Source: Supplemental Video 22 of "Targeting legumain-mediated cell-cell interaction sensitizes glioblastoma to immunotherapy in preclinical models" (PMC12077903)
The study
The authors study legumain (LGMN), a protease made by tumour-associated macrophages, and ask how it acts on macrophages and on glioblastoma cells, using cultured cells and mouse tumour models.

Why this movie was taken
It is one of four movies (20-23) used to measure the movement speed of human THP1 macrophages given LGMN recombinant protein, with or without the STAT3 inhibitor WP1066 or the GSK3β inhibitor AR-A014418. The caption does not say which condition this one is; by order it may be LGMN plus WP1066, but this is unsure. THP1 cells were differentiated into macrophages with PMA. Cells in a 96-well plate were imaged in an Incucyte, one image every 15 min for 24 h, and tracked with TrackMate. One panel: a grey image, with coloured circles and lines that appear to be TrackMate's detected spots and tracks. The paper does not explain the colours; they run from blue at left to red at right and should not be read as a fluorescent marker. No clock or scale bar is printed.

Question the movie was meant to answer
How do the macrophages move over time under this treatment, and how fast?

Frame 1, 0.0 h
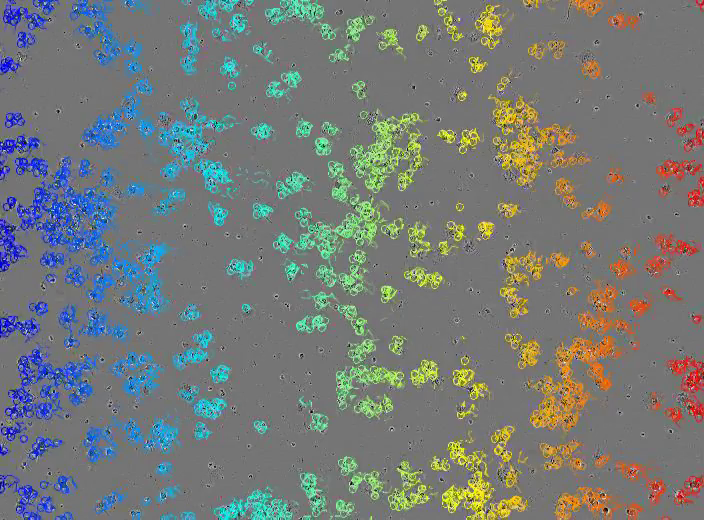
These are human THP1 monocytes that PMA, a protein kinase C activator, has turned into adherent, macrophage-like cells; in other THP1 work PMA blocks both entry to S phase and exit from G2/M, so most stop dividing (PMC7347797). On plastic, such macrophages generally crawl by pushing out actin-rich protrusions, gripping through integrins and pulling up the rear with myosin, often turning so that they explore without going far. Recombinant legumain stands in here for the protease that tumour-associated macrophages make. The experiment asks whether it changes motility, and whether STAT3 or GSK3β signalling is needed. This well may also contain the STAT3 inhibitor WP1066, but that is unconfirmed.

At the start, the macrophages are spread unevenly, in dense islands of touching cells and many small separate units, with wide, nearly empty substrate between them. A small unit often carries three or four overlapping spots but is only about two spot diameters wide, so it may be a single spread cell. PMA-treated THP1 cells are known to settle in small colony-like clusters (PMC9677084), so cohesion probably contributes, though uneven seeding could give the same pattern. The tiny scattered bodies between islands, mostly untracked, are probably debris or cell fragments.

No migration can be judged from one image. The track lines already drawn cannot record past movement, so they must show movement still to come, over an unknown stretch of time; most stay short and tangled near their islands, hinting at local wandering. Overlay hides most cell outlines, so spreading and polarity are hard to assess.

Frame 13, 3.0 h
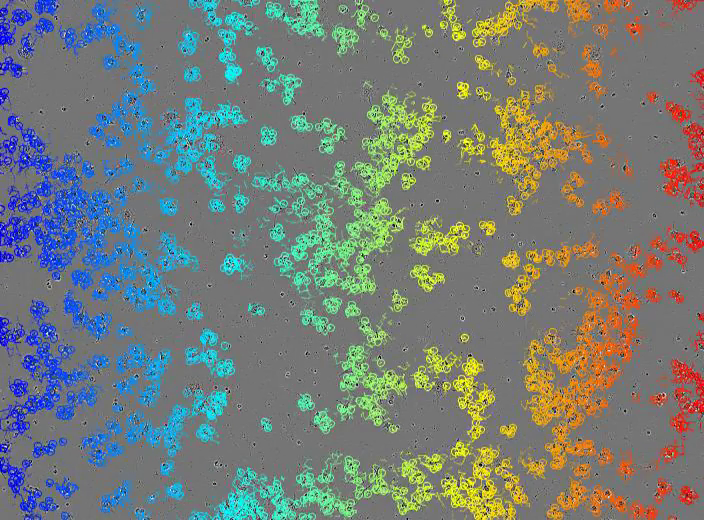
The macrophages are loosening and spreading out from their islands, but most stay close to home. In the centre, cells on facing edges of neighbouring islands gradually move into the gap, and by 3 h scattered cells almost bridge it. The large island nearby also becomes broader and less compact, and the area marked as cells rises from about 25% to 35% of the field. Several isolated units barely leave their starting places, so motility differs among cells and is mostly short-range. This fits cells spreading on the substrate and crawling by repeated protrusion and retraction with little persistence. The debris shifts only slightly and the cells share no common direction, which argues against drift.

More spots are marked, but that need not mean proliferation. Flattening cells may be detected several times, or cells leaving clumps may be separated more easily; arrival from outside the field could also add some. The track lines change between frames, and some lie on bare substrate ahead of cells, so they show a limited time window that includes the near future and make cells look more widely spread than they are. Legumain or inhibitor effects cannot be inferred without the matched wells.

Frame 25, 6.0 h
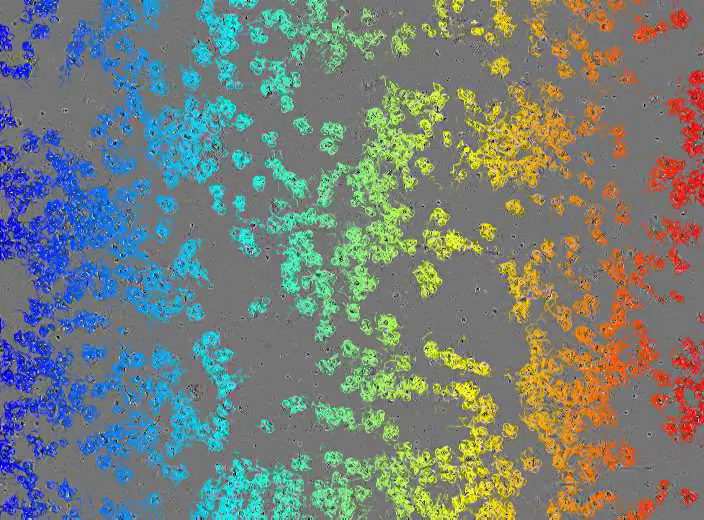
The macrophages are now rearranging as well as spreading: they pull together into strands and compact clumps while gaps open inside formerly even patches. Left of the central clearing, cells from two separate groups close the space between them from about 3.5 h and form a continuous curved chain by 5 h, which persists to 6 h. Above it, a cell or small group crosses bare substrate by about one and a half of its own widths between 3.5 and 4.5 h. It meets a strand reaching out from the central island by about 5 h and then stays beside it. The central island meanwhile splits into denser columns with bare substrate between, and the large island to its right broadens toward its neighbours.

Crawling cells that meet and then stay in contact could produce this, so adhesion between cells probably matters, supporting the earlier suspicion of cohesion; chemokines or uneven substrate could contribute. The crossing shows that some of these cells can travel quickly over open ground, yet other isolated units barely move, so motility is very uneven.

Such units often carry several overlapping spots, so switching between detections on one cell could inflate measured speed. No treatment effect can be judged from this well alone.

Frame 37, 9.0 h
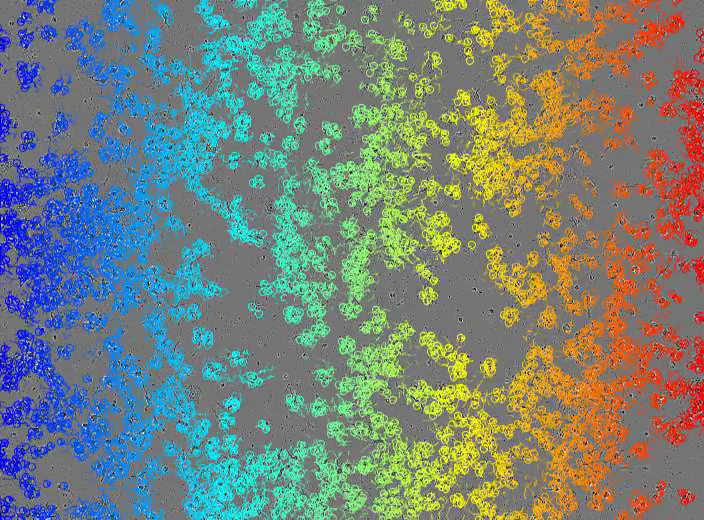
The macrophages keep exchanging neighbours, and their contacts prove reversible. The curved chain left of the central clearing comes apart near its middle by about 7 h. Its upper part then splits into small groups, some of which edge into the clearing, while its lower part stays beside the left-hand population. Meanwhile, cells behind it fill the gap between the upper and lower left-hand groups, joining them in an uneven strand by 8.5–9 h. The earlier chain was thus a temporary arrangement. Adhesion is probably strong enough to hold cells together for an hour or two, but local pulling and protrusion can break it.

Cells spread over more of the substrate, yet a lone unit at the lower edge of the clearing hardly moves, so motility stays uneven and short-range. At 8 h the whole field, debris included, jumps sideways and then returns; uncorrected, this would briefly inflate measured speed. More spots still do not establish proliferation.

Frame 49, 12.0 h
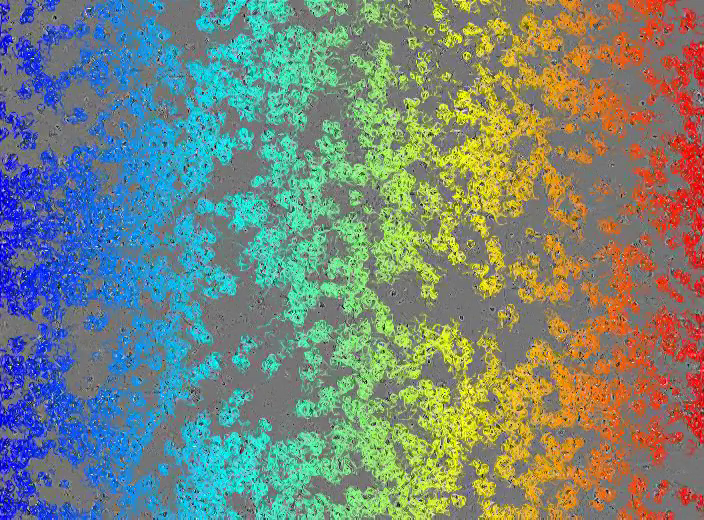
The macrophages are now joining their islands into a looser, branching network, while older links still break. The strand reaching from the left-hand population into the clearing thins at its base and is cut off by about 10.5 h. Its tip, now a compact group, meets the central island by 11–11.5 h and stays there. The cells have thus swapped one set of neighbours for another, supporting reversible adhesion. From about 10.5 h, cells also link the central island to the population below it, and small groups above the island merge with its upper edge.

These gains come from short advances at many edges, probably by local protrusion and crawling, with contact slowing cells that meet. The clearings shrink but remain, and the small unit at the right tip of the central island hardly moves.

Spots now crowd each group more densely. Flatter cells with more internal texture, or a change in focus, could split one cell into several detections, so neither proliferation nor faster movement follows from the denser overlay.

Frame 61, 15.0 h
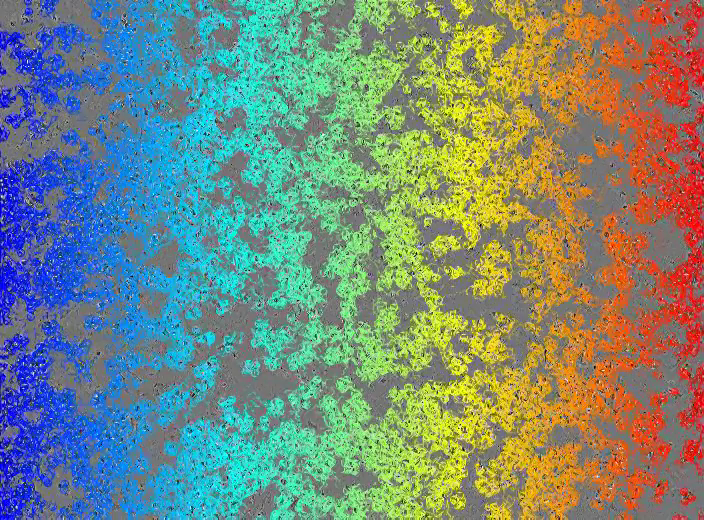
The macrophages keep filling open substrate while remaking their network, trading one bridge for another. The link from the central island to the cells below thins and parts by about 13.5 h. Meanwhile the cells at the island's lower right tip advance across the gap and meet the lower group by about 14 h, and by 15 h the middle column has nearly closed its own gap again. Between these, the central island separates into roughly parallel columns, and the group below is partly cut off from the population beneath it.

Holes opening beside new bridges suggest that cells are being redistributed: probably, protrusions pull a strand's ends toward different neighbours until weak contacts fail. Contact guidance by uneven substrate is possible, but the columns shift too much to require it. Redistribution is not the whole story, because the area marked as cells also rises, from about 63% to 72% of the field.

The clearing between the left-hand population and the upper central island shrinks to small pockets by about 14 h as cells advance from both sides, whereas the larger clearing farther left only narrows and stays open. This remains dispersal by many short moves. Crowding makes identity swaps between tracks more likely, so the longer-range coverage says little about individual speed.

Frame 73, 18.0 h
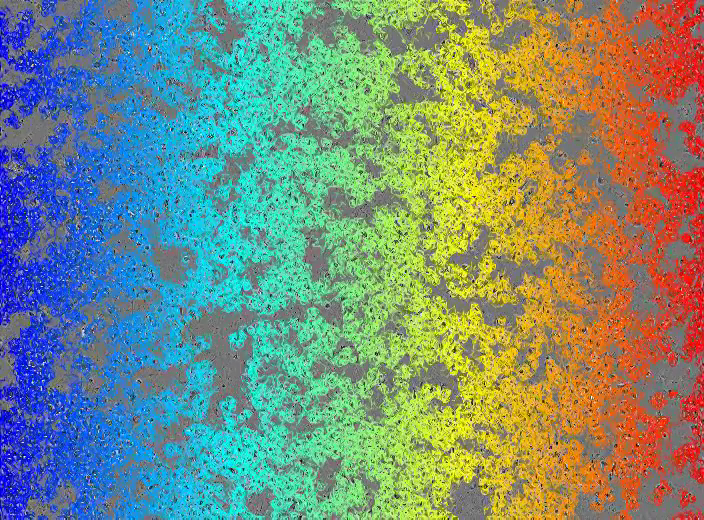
The macrophages are now merging their network into a nearly continuous, perforated sheet. The parallel columns of the central island fuse from the edges of the gap between them: they touch along part of it by about 16 h and it is mostly closed by 17 h, while their lower ends join the group below. That group then connects with the population beneath it by 17.5–18 h, and the clearing to the right narrows to a channel. The cleft on the columns' left side persists to 17 h, then shrinks.

Some openings still appear or widen, including one above the fused columns, so local pulling and rearrangement continue. But covered area keeps rising, from about 72% to 80% of the field over these 3 h, at much the same pace as before, so moving cells from place to place cannot explain the filling alone. Further flattening and outward crawling probably contribute; residual division after incomplete differentiation cannot be excluded. Track lines also cover substrate that cells have recently left or will soon reach, and so exaggerate cell coverage; a fuller field does not mean faster cells.

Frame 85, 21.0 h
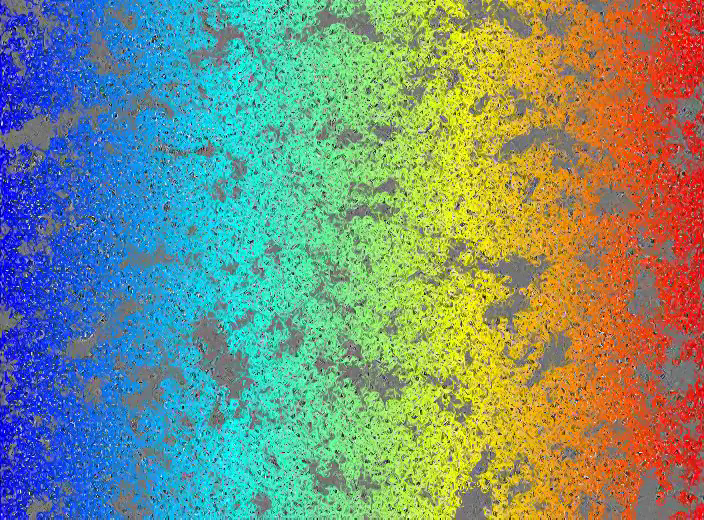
The macrophages are closing most of the remaining openings, turning the perforated sheet into a nearly continuous layer. In the large branched clearing left of centre, the narrow arm toward the central columns goes first: cells from both sides bridge it at several points from about 19 h and largely fill it by 20 h. The small group projecting into the clearing joins the cells to its right by about 20 h, and the wide trunk shrinks to an irregular pocket, about half its 18 h area, by 21 h. Narrow gaps closing piecemeal suggest local spreading and crawling rather than a coordinated advancing front.

The layer remains mobile: right of centre, a pocket opens gradually, is clear by about 20.5 h and is still there at 21 h, while nearby openings change shape. Weak contacts probably still part under pulling. At 20 h the whole field jumps sideways by about one spot diameter and returns, as at 8 h, so the brief narrowing of gaps in that frame is not cell movement. Crowding may limit how far each cell can travel, but the overlay, now covering almost everything, cannot show whether individual cells have slowed, or separate flattening from residual division.

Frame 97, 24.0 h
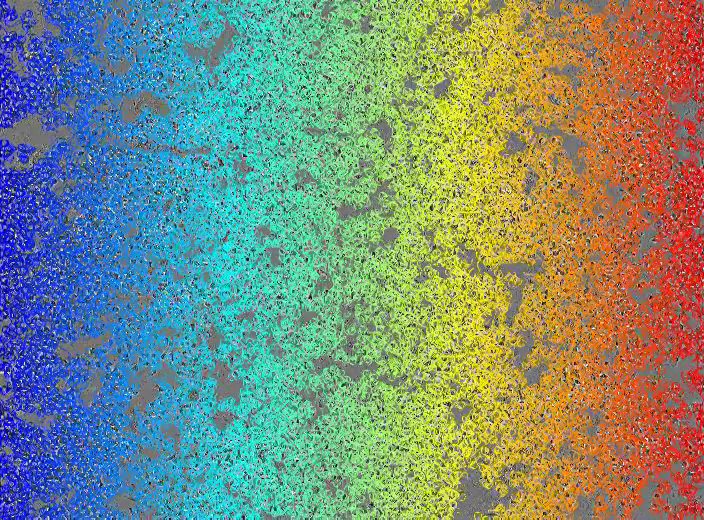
The macrophages have nearly stopped gaining ground as a population, but the layer is still rearranging: the remaining openings narrow, divide and shift more than they clear. Right of centre, two neighbouring pockets join by about 22 h as the cells between them give way. Cells on both sides then squeeze the joined space into a thin, bent cleft by 23.5-24 h. Two pockets nearer the right edge shrink, and the old trunk of the left-hand clearing loses about half its open area by 22 h, then lingers as one main pocket with smaller ones beside it. Contacts therefore still part locally while short-range crawling and spreading close space elsewhere. The opening at the lower edge persists and extends sideways, so closure is not uniform.

The area marked as cells levels off near 88-89% from about 22 h and then dips slightly. The dip comes as the track lines thin out over roughly the last 2 h, as expected when lines show future as well as past positions and no future remains. Thinner lines are therefore not evidence of slowing or of cells withdrawing, and they may hide some late closure. Over 24 h, islands became a mobile, nearly continuous layer; any legumain or inhibitor effect needs the matched wells' speeds.

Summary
PMA-differentiated THP1 macrophages probably move here by local protrusion, adhesion and retraction, pausing where they meet neighbours but not locking together. At 0 h they sit in separate islands and small units with wide bare substrate between. By 3 h the islands loosen and broaden, and by 5-6 h cells from different groups form a curved chain left of the central clearing. That chain breaks by about 7 h, and a later strand is cut off by 10.5 h, its tip joining the central island by 11-11.5 h. Bridges are traded again at 13.5-15 h, showing that contacts are reversible. The islands become a branching network by 12 h, a perforated sheet by 18 h and a nearly continuous layer by 21-24 h, with pockets still opening and closing. The area marked as cells rises steadily from about 25% of the field to 63% at 12 h and 88% at 21 h, then levels off. Gaps close piecemeal, without a shared direction or a coordinated front. Crawling and flattening probably both contribute; residual division cannot be excluded, because the overlay hides individual cells.

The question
The movie answers how the macrophages move only partly, and how fast only in relative terms. Movement looks local and uneven, with groups exchanging neighbours; 0-12 h shows this best, while gaps still separate groups. In the first 7 h, units that stay separate long enough to follow shift by a median of about a seventh of their own width in an hour and a fifth in 3 h. This favours slow cells, because movers soon merge with others; one crossed about one and a half widths in an hour. The same rough measure gives similar hourly values in the other three movies and cannot rank the treatments. From about 15 h crowding and dense overlay hide single cells, so slowing or speeding cannot be judged. There is no scale bar or printed speed. Repeated detections, identity swaps and the brief field jumps at 8 h and 20 h could all inflate measured speed; the same two frames stand out in all four movies, so the jumps probably come from the instrument. The condition is uncertain too, so any effect of legumain, STAT3 or GSK3β needs the matched wells' speed data.

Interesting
1. Marked area grows about 3.5-fold between 0 and 24 h, and already 2.5-fold by 12 h, although PMA blocks most THP1 division (PMC7347797). That is probably too fast for division alone. The other three movies fill in the same way: two from about 25% to over 80%, and one that starts at 51%. The filling is therefore not special to this well. Flattening fits, since PMA-treated THP1 cells keep enlarging for two days after PMA is removed (PMC9677084); arrival from outside the field or more detections per cell could add. I am confident of increased coverage, though the overlay exaggerates it, but unsure of the cause. Nuclear counts, EdU labelling and single-cell area from a membrane dye would separate these.

2. Bridges form, last an hour or more and part (5-7, 10.5 and 13.5 h). Adhesion may compete with pulling by protruding cells. I am fairly sure of the rearrangement, but not the mechanism. Integrin-blocking antibodies or myosin inhibition, with labelled membranes, would test it.

3. Some isolated units barely moved for hours, and one flat, textured body beside the left-hand population stayed put for about 18 h with almost no spots on it. If it is a cell, the tracking misses some still cells, which would bias speed upward. Cells may differ in activation or viability, or the substrate may vary locally. Confidence is low, since a stationary unit could be a dead cell. A viability dye, sparse labelling and repeat wells on uniform coating would help.

